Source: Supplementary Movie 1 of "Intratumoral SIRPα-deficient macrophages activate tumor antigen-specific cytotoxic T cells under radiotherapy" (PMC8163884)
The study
The authors give local X-ray irradiation to mouse tumours (MC38 colorectal, Pan02 and KPC pancreatic) in wild-type mice and in mice lacking SIRPα, an inhibitory receptor on macrophages and other myeloid cells, and compare the tumours and their immune cells.

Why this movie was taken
It accompanies an in vitro test of T cells taken from tumours. MC38 tumours in Sirpα-/- mice received a single 8 Gy dose; three days later CD8+ tumour-infiltrating T cells were isolated and put in culture with MC38 cells at 1:4 (MC38:T cells). The view is a single greyscale panel with no colour, labels, clock or scale bar. The methods mention CFSE and propidium iodide for this assay, but no fluorescence is visible in the first and last frames. Images were captured every 10 s over 3 h; the file has about 255 distinct frames, fewer than that implies, so the real time per movie frame is unsure. The paper does not mark which cell is which in the frames.

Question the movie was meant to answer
How do the MC38 cells and the T cells behave, and do their shape, contacts or condition change, during coculture?

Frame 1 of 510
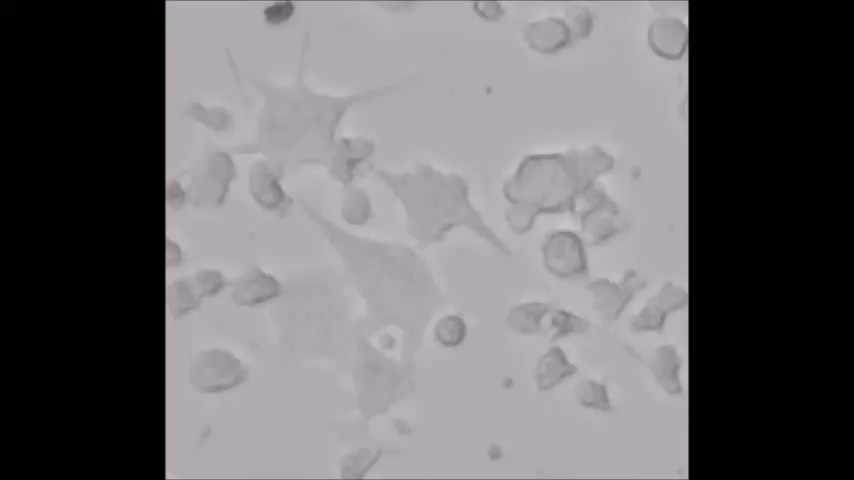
Two cell populations share this dish: MC38 colorectal tumour cells, and CD8+ T cells taken from irradiated MC38 tumours in SIRPα-deficient mice. A CD8+ T cell normally crawls over its targets, sampling peptide–MHC class I with its receptor. When it recognises antigen, it stops, builds a synapse and releases perforin and granzymes there, and the target may then round up, bleb or swell and lyse. Because these T cells were primed in the tumour, the coculture asks whether they can attack MC38 cells without the tumour's myeloid cells around them.

No cell is labelled, so I assign identity by shape. The broad, thin cells in the centre and upper left are probably MC38, well spread and anchored by long tapered processes, which suggests intact adhesion and cytoskeleton. The small, compact cells are probably T cells; several are elongated or irregular, as motile, activated lymphocytes often are, while others are round. Some already touch the spread cells, including a small group lodged between two of them, and others crowd around a larger rounded cell to the right, possibly a tumour cell that is loosely attached, dividing or already injured. A single frame cannot tell productive synapses from chance contact, and the spread cells show no obvious blebbing or collapse yet.

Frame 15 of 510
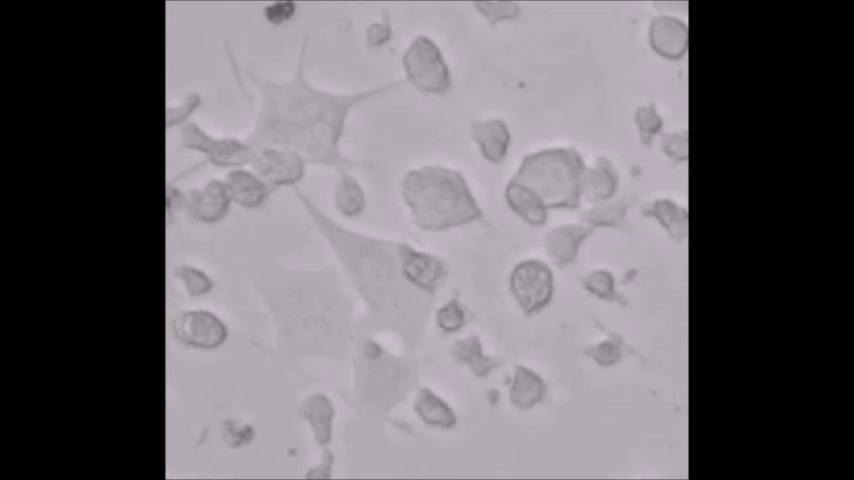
One of the presumed MC38 cells, the central one, is losing its spread shape. It withdraws its long tail and its opposite tip and ends as a compact, polygonal body, while its spread neighbours keep their processes. Losing adhesions while actomyosin contracts would produce this, and most of the tail goes in just a few frames. Small cells touch the tail base and the opposite flank as it shortens, so an early response to T-cell attack is possible, but ordinary tail retraction or entry into mitosis would look similar. There is no clear blebbing or lysis yet.

The presumed T cells crawl, swapping between elongated, ruffled and compact shapes. Most contacts turn over, as in scanning: a cluster beside the upper spread cell gathers and then loosens, and another cell climbs onto the elongated one. The large rounded cell keeps its company, though its partners rearrange.

Below it, a smooth round cell ruffles and then fills with vesicle-like structures. Its identity is uncertain; this could be vacuolation, active fluid uptake or, partly, a focus change.

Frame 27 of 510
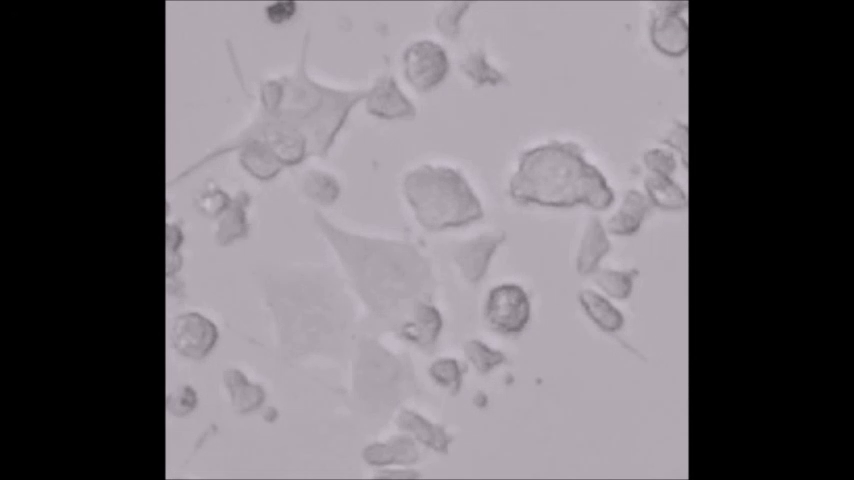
The CD8+ T-cell-like cells are mostly still scanning: they crawl, polarise and change partners. One slides along the flank of the elongated presumed MC38 cell to its lower end without stopping, while that cell's upper process shortens. Two others stay lodged on the lower flank of the upper spread cell after their neighbours leave, the most durable contact there and a candidate synapse. That cell's body narrows on the same side, so it is probably losing adhesion locally, though normal remodelling could do this.

The central cell that retracted earlier holds its compact, ruffled shape, neither rounding fully nor blebbing. Mitotic entry or rapid lysis now looks less likely, but early injury remains possible. The large rounded cell gains lobes continuous with its outline; these may be flattened T cells or its own protrusions.

The vesicle-filled cell keeps its texture through several brief contacts, so focus alone is an unlikely explanation. No presumed MC38 cell has clearly lysed.

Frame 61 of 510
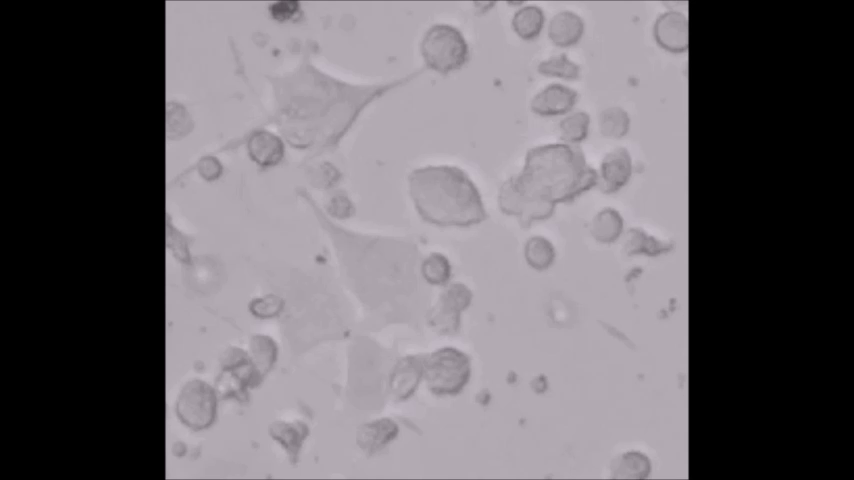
The presumed MC38 cells are withstanding contact so far: none clearly lyses. The elongated cell regrows its upper process after the earlier shortening, so that looks like reversible remodelling. The upper spread cell loses most of one process but extends another as a long, thin arm to the granular round cell. Of its two lodged partners, one stays round at the flank while the other becomes a faint, flattened outline over or under the body. That suits firm adhesion, perhaps a synapse, though without visible killing yet. The central cell's edge smooths and stays unblebbed, weakening the case for early injury.

The large rounded cell compacts, gathers bright vesicles at one pole, then pushes out a pale, smooth lobe there. The lobe grows outward from a small wisp at the cell edge over about ten frames and broadens into thin lobes, while the vesicles fade. No small cell arrives at that spot, so this is probably the cell's own protrusion, perhaps a bleb spreading into a lamellipodium, rather than a flattened partner.

More T-cell-like cells are now smooth and round, many away from targets. They have probably lost polarity or paused; antigen recognition alone would not explain this. The vesicle-filled cell moves toward the lowest spread cell and meets a small cell there, its vesicles less distinct.

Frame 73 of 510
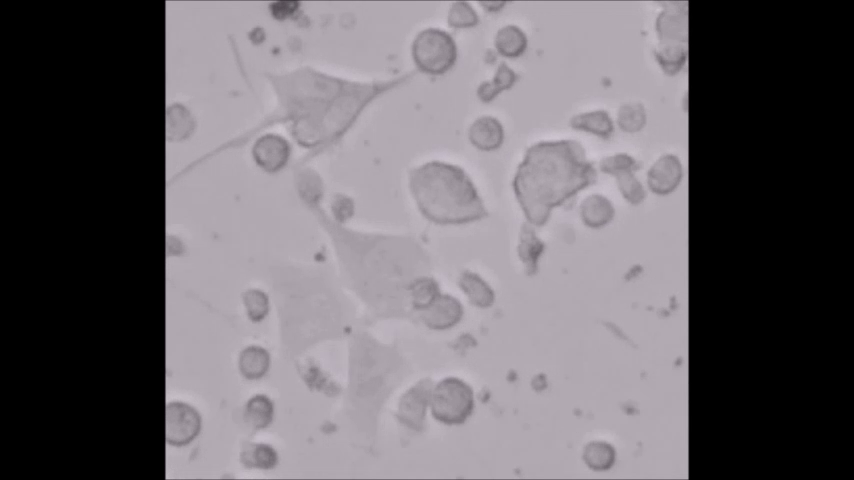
The presumed MC38 cells keep their integrity while the T-cell-like cells mostly keep moving between contacts. The vesicle-filled cell becomes smoother and more evenly rounded although a small, flattened partner stays against it. Its texture was therefore probably a reversible change in vesicle traffic or fluid uptake rather than early lysis.

The large rounded cell draws in its broad lobes and ends with a single tapered protrusion continuous with its body. No separate cell emerges as the lobes retract, which fits remodelling of its own cortex. An elongated small cell crawls up to that protrusion's tip, while others nearby come and go.

The upper spread cell narrows and its arm shortens as the granular round cell moves closer, perhaps tethered to it. Its flank and flattened partners both persist, still without blebbing. Two small cells now sit together on the elongated cell's side, a new candidate for a lasting contact.

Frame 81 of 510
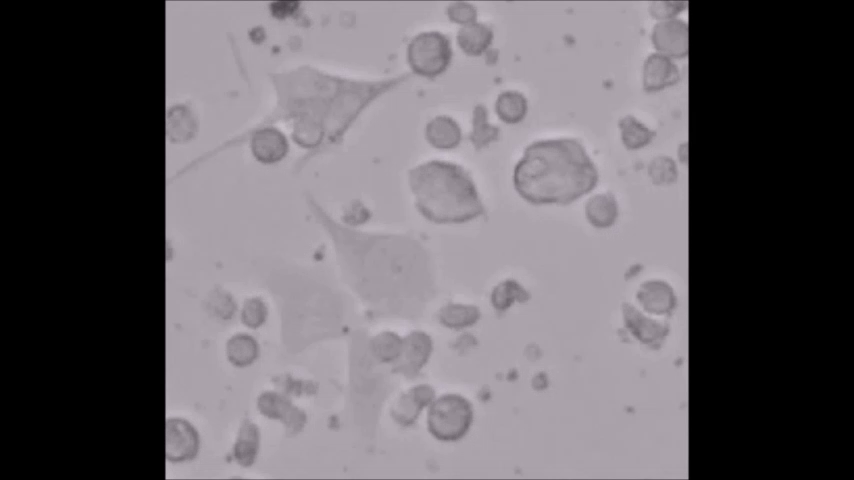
The large rounded cell, presumably MC38, draws in its surface and remodels inside without visibly dying. Its tapered protrusion retracts as the small cell at the tip crawls away, and its scalloped edge then smooths, consistent with its cortex contracting and absorbing the lobes. A small refractile spot inside, on the side away from its remaining round partner, enlarges into an oval, vacuole-like outline. Fluid taken up by macropinocytosis or swelling of an internal compartment could produce this; early injury is possible, but there is no clear blebbing or loss of the cell edge. No small cell visibly enters there.

The pair on the elongated cell's flank does not hold its position: both slide off together onto the lowest spread cell. My suggestion of a lasting contact is therefore weakened; the pair seems more attached to each other than to one target. The upper spread cell keeps both partners and its shape, so these prolonged contacts still bring no visible lysis.

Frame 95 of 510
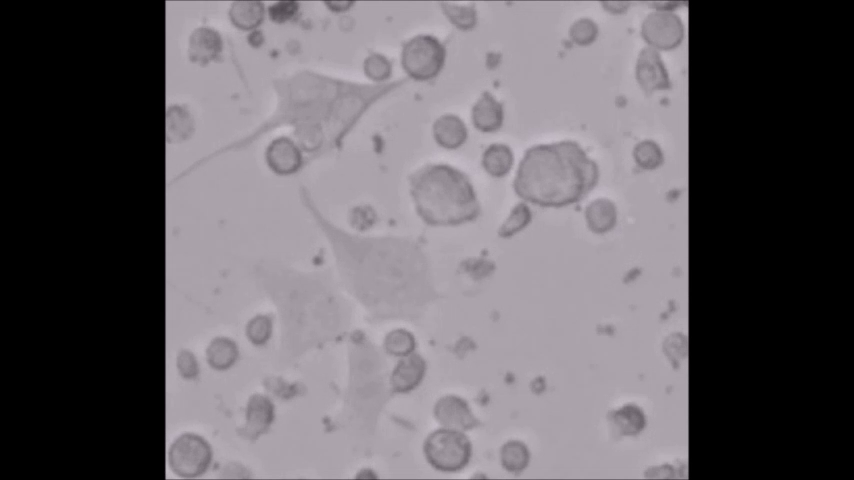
The large rounded cell, presumably MC38, shows that its internal change was reversible. Its vacuole-like outline shrinks and fades while the cell edge stays intact, then overlapping lobes spread from the opposite side. No T-cell-like cell is seen arriving where they form, which supports the cell's own cortical remodelling. The vacuole may have been a macropinosome that shrank or fused with another membrane, though a focus change could help hide it. Early injury is now less likely.

One T-cell-like cell samples two candidate targets in quick succession. It stretches across the gap between the central cell and the large cell, then contracts and slips around the large cell's lower edge, ending elongated. Fast reshaping without arrest fits scanning better than a stable synapse.

The travelling pair now sits at the lowest spread cell's edge, still together. The upper spread cell's round flank partner shifts toward the flattened one, so that contact is persistent but not fixed. No presumed MC38 cell visibly lyses.

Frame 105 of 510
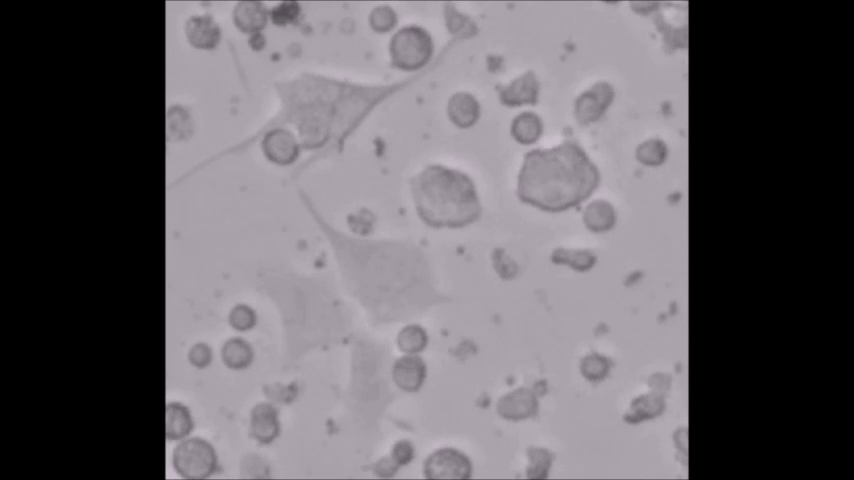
One round cell at the upper right edge of the field is probably the first to lyse. A T-cell-like cell leaves its lower side, and a second presses onto its upper side just as it starts to change. Over the next five or six frames the round cell swells by roughly a fifth, loses its dark rim and becomes a very pale balloon with a darker remnant at one end. A leaking membrane would do this, letting water in and dense contents out; the cells around it stay crisp, so loss of focus is unlikely. Its identity is uncertain, and contact on both sides fits T-cell killing without proving it.

The T-cell-like cell below the large rounded cell narrows at the waist, detaches and crawls off as a dumbbell shape, confirming brief scanning. The large cell absorbs most of its lobes into an angular, intact outline and keeps its round partner.

The upper spread cell's arm now runs past the granular round cell, which has shifted alongside, toward another small cell, so my tethering idea is weaker. Its flank partners and the travelling pair persist, without visible lysis.

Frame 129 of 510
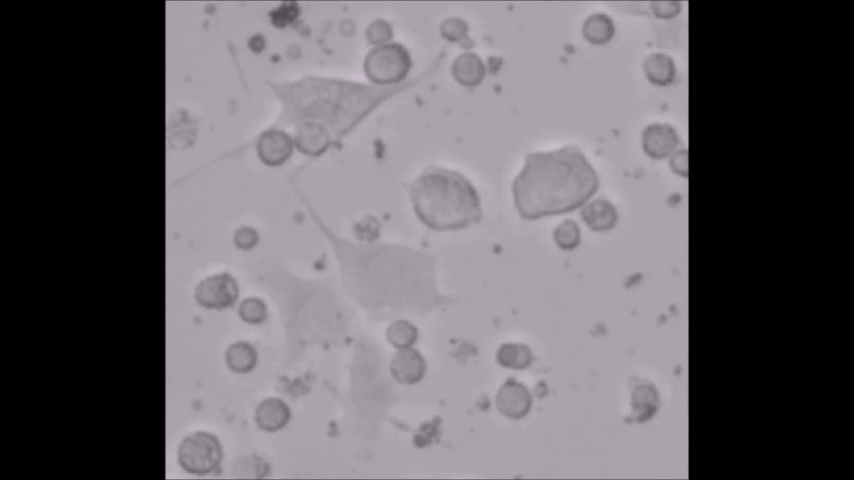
The large presumed MC38 cell pushes out a protrusion and then fills it. A smooth, pale lobe bulges quickly from the side away from its long-standing round partner, broadens into a wedge and merges into a wider, flatter-edged body. No small cell arrives at that spot, so this looks like cytoplasm flowing into a bleb-like lobe that the cortex then takes over: active remodelling rather than death.

T-cell-like cells still sample it. A two-lobed one touches its upper edge with a flat, pale front, then rounds up and leaves. The dumbbell cell, which I described as crawling off, apparently comes back, rounds and stays beside the round partner.

On the upper spread cell, the flattened partner becomes a rounded outline at the flank as the body margin narrows, supporting a separate adherent cell.

The pale ghost at the upper right edge is no longer in view. The dark-rimmed cells now near that edge arrive separately, so they do not argue against its lysis.

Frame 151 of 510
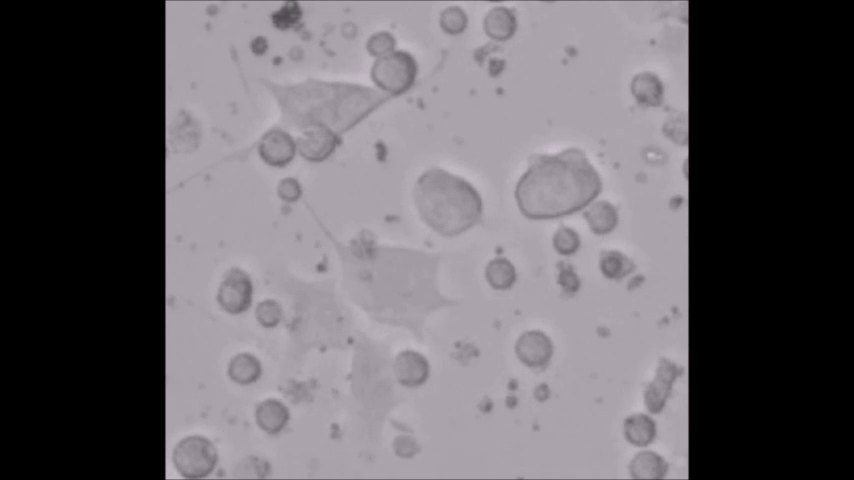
The T-cell-like cells have mostly rounded up and slowed: their typical step is only about an eighth of that in the opening frames, well before any spread cell shows clear damage. Loss of polarity across the field suggests a shared cause, such as stop signals after activation or culture stress, rather than arrest on targets alone. A few still scan. The travelling pair separates after staying together for some 70 frames: the smaller member leaves the lowest spread cell quickly and ends alone, below the large rounded cell. A dark-bodied cell in the lower right briefly meets a round neighbour, then crawls away behind a broad, pale front, probably an actin-driven lamellipodium.

The formerly granular round cell settles from the upper spread cell's thin arm onto the tip of its body, so that contact is kept. Another small cell settles at the elongated cell's upper process as its tip shortens slightly; contact-induced retraction or chance would both fit.

The large presumed MC38 cell gathers into a sharply edged oval beneath thin upper lobes, probably redistributing cytoplasm again, while keeping its round partner. The upper spread cell's two flank partners also stay. No presumed MC38 cell visibly lyses.

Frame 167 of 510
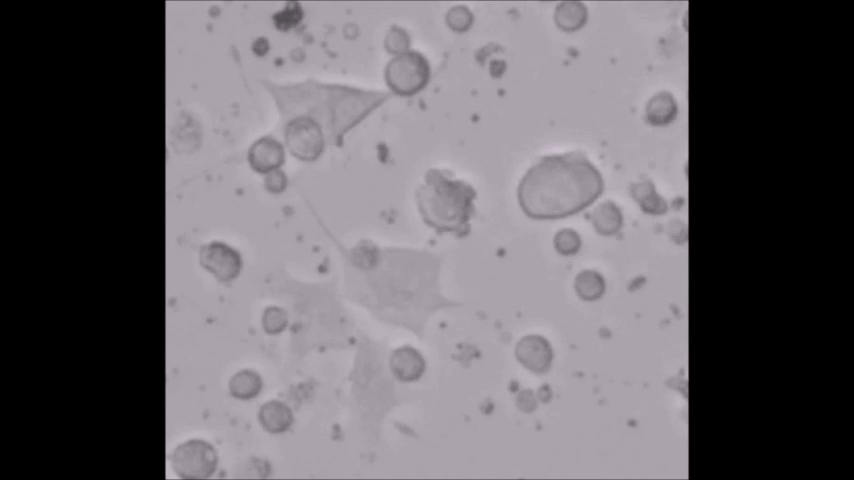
The central presumed MC38 cell now shows the first clear sign of injury. It keeps a smooth, compact outline for most of the interval, then its margin on the side facing the large cell abruptly turns jagged, and within a few frames knobbly blebs cover that side and both ends. Onset this sudden and sustained suggests actomyosin contraction tearing membrane from cortex, as caspases cause in apoptotic cells by activating ROCK1. I had played down early injury here; that should be reopened.

No T-cell-like cell is attached when blebbing starts. Granzyme-induced death can lag behind contact, and T-cell-like cells did touch this cell earlier, so a delayed hit is possible, but spontaneous apoptosis or reversible blebbing would look alike. Membrane rupture is not evident.

The large cell stays intact. On the upper spread cell, the formerly flattened partner slides over the body, exposing a tapered process, and its round companion gains a small neighbour; this longer contact still brings no visible blebbing.

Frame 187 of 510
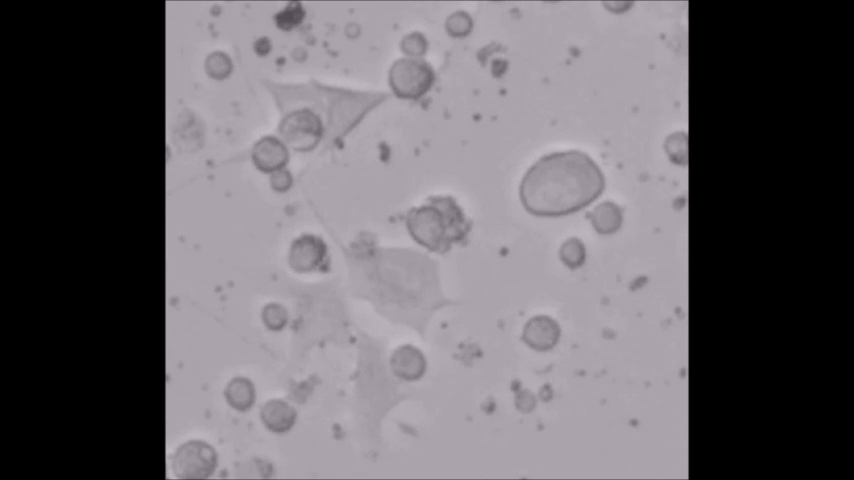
The central presumed MC38 cell is still blebbing, so a brief ruffle is unlikely. Blebs first stud most of its margin, then late in the interval gather on the side facing the large cell, while a smooth, sharply outlined round body appears at the opposite side. The actomyosin cortex has probably contracted around the main cell body, leaving blebs at one pole, as in apoptosis; a large smooth bleb or an overlying round cell could look similar. No small cell is seen arriving there, and without a visible propidium iodide signal, death and its cause remain unproven.

The large cell stays healthy-looking: it absorbs its thin upper lobes into a smooth oval and keeps its round partner, so injury is not general. Left of the elongated cell, a dark, irregular, T-cell-like cell crawls quickly toward it, then rounds up, knobbly-edged, and stays; arrest, pausing or stress could explain this. The upper spread cell's flank partners persist without visible killing.

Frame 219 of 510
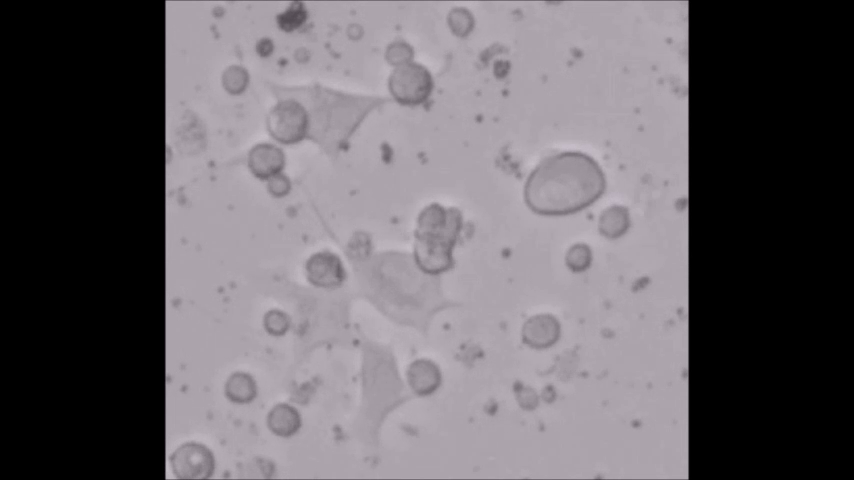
The central presumed MC38 cell moves from surface blebbing to larger-scale deformation. Its smooth body shifts away from the blebbed pole, pushes a lobe toward the elongated cell, briefly draws it back into an oval, then ends as several tightly packed round lobes while the fine blebs dwindle. Pressure-driven extrusion and retraction under a contractile cortex could do this, with apoptotic fragmentation now the more likely course. Because the lobes keep sharp edges and none clearly separates, I see neither rupture nor released apoptotic bodies. The smooth body deforms with the rest, so an overlying round cell is less likely, though not excluded, and T-cell causation remains unproven.

The knobbly cell beside the elongated one smooths and rounds, making early death less likely there. On the upper spread cell, the sliding partner rolls to the margin, rounds up and separates from its companion, leaving the body intact: prolonged contact without visible killing. The lowest spread cell narrows and sharpens, probably contracting. The large cell remains intact as its round partner loosens.

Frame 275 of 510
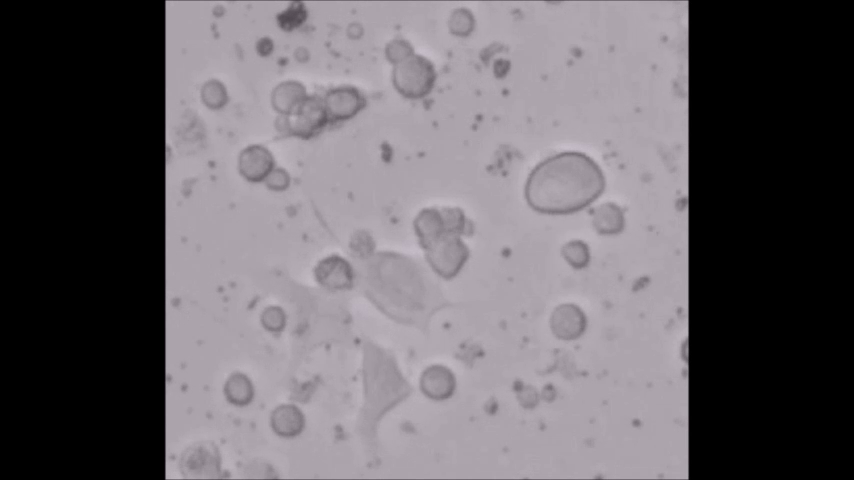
The upper spread cell, presumably MC38, abruptly collapses. It keeps a broad, anchored shape until late in the interval; then its margin turns jagged, and it shrinks into packed, dark-edged lobes, leaving thin strands where it was anchored. Adhesion loss with violent cortical contraction and blebbing fits apoptosis better than mitotic rounding, which is usually smoother.

This revises my repeated reading of harmless contact. The round partner stays on the body until the collapse and turns coarsely textured just before it; the first small blebs then appear right beside it. Long contact followed by sudden collapse fits delayed granzyme killing, but spontaneous death remains possible. A smooth sphere swells out of the collapsing body within about ten frames while the textured partner is still visible next to it, so that sphere is probably a large bleb.

The central cell stays lobed and enlarges one smooth lobe, without clear fragmentation. In the lower left corner, a round cell of uncertain identity loses its sharp rim and ends pale with a grainy core, while nearby cells stay crisp. Lysis is plausible, though that cell could have shifted in focus. The large and elongated cells remain intact.

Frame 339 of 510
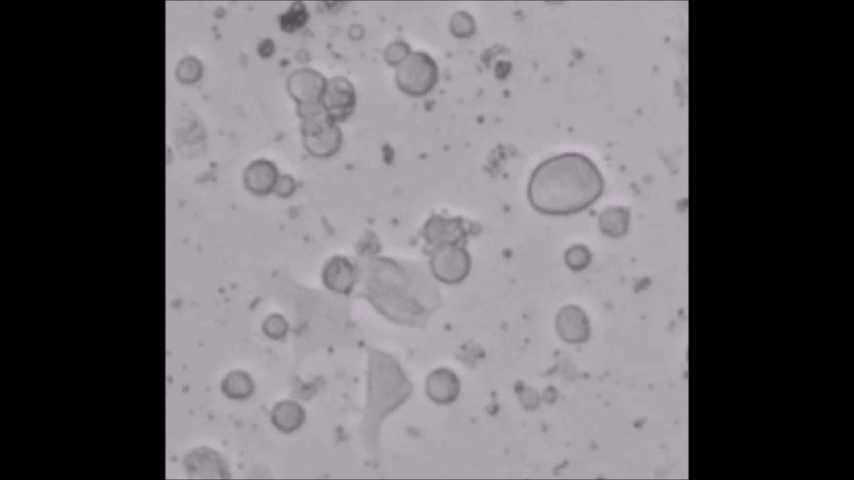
Two presumed MC38 cells are now coming apart in a way that fits apoptosis. The collapsed upper cell loses its last anchoring strand early in the interval, then its packed lobes swing from a row along its old axis into a chain of smooth, round bodies, two with coarse contents. Blebs probably swell as the cortex fails beneath the membrane. The lowest, coarse-textured sphere emerges where the attached partner lay and has its size and texture, so it is probably that T-cell-like cell rather than a fragment. The central cell's upper pole breaks into smaller knobs while its lower lobe rounds into a smooth sphere. This strengthens fragmentation over reversible blebbing, although the pieces stay together.

The elongated cell may be next: its thin upper strand shortens, its lower process fades and its body creases late, beside a persistent textured partner. A small, pale, grainy cell also stays at its upper end. The elongated cell is not clearly dead.

The large cell stays intact, so damage is selective. The lower-left corner cell ends with a better-defined body, weakening my suggestion of lysis there.

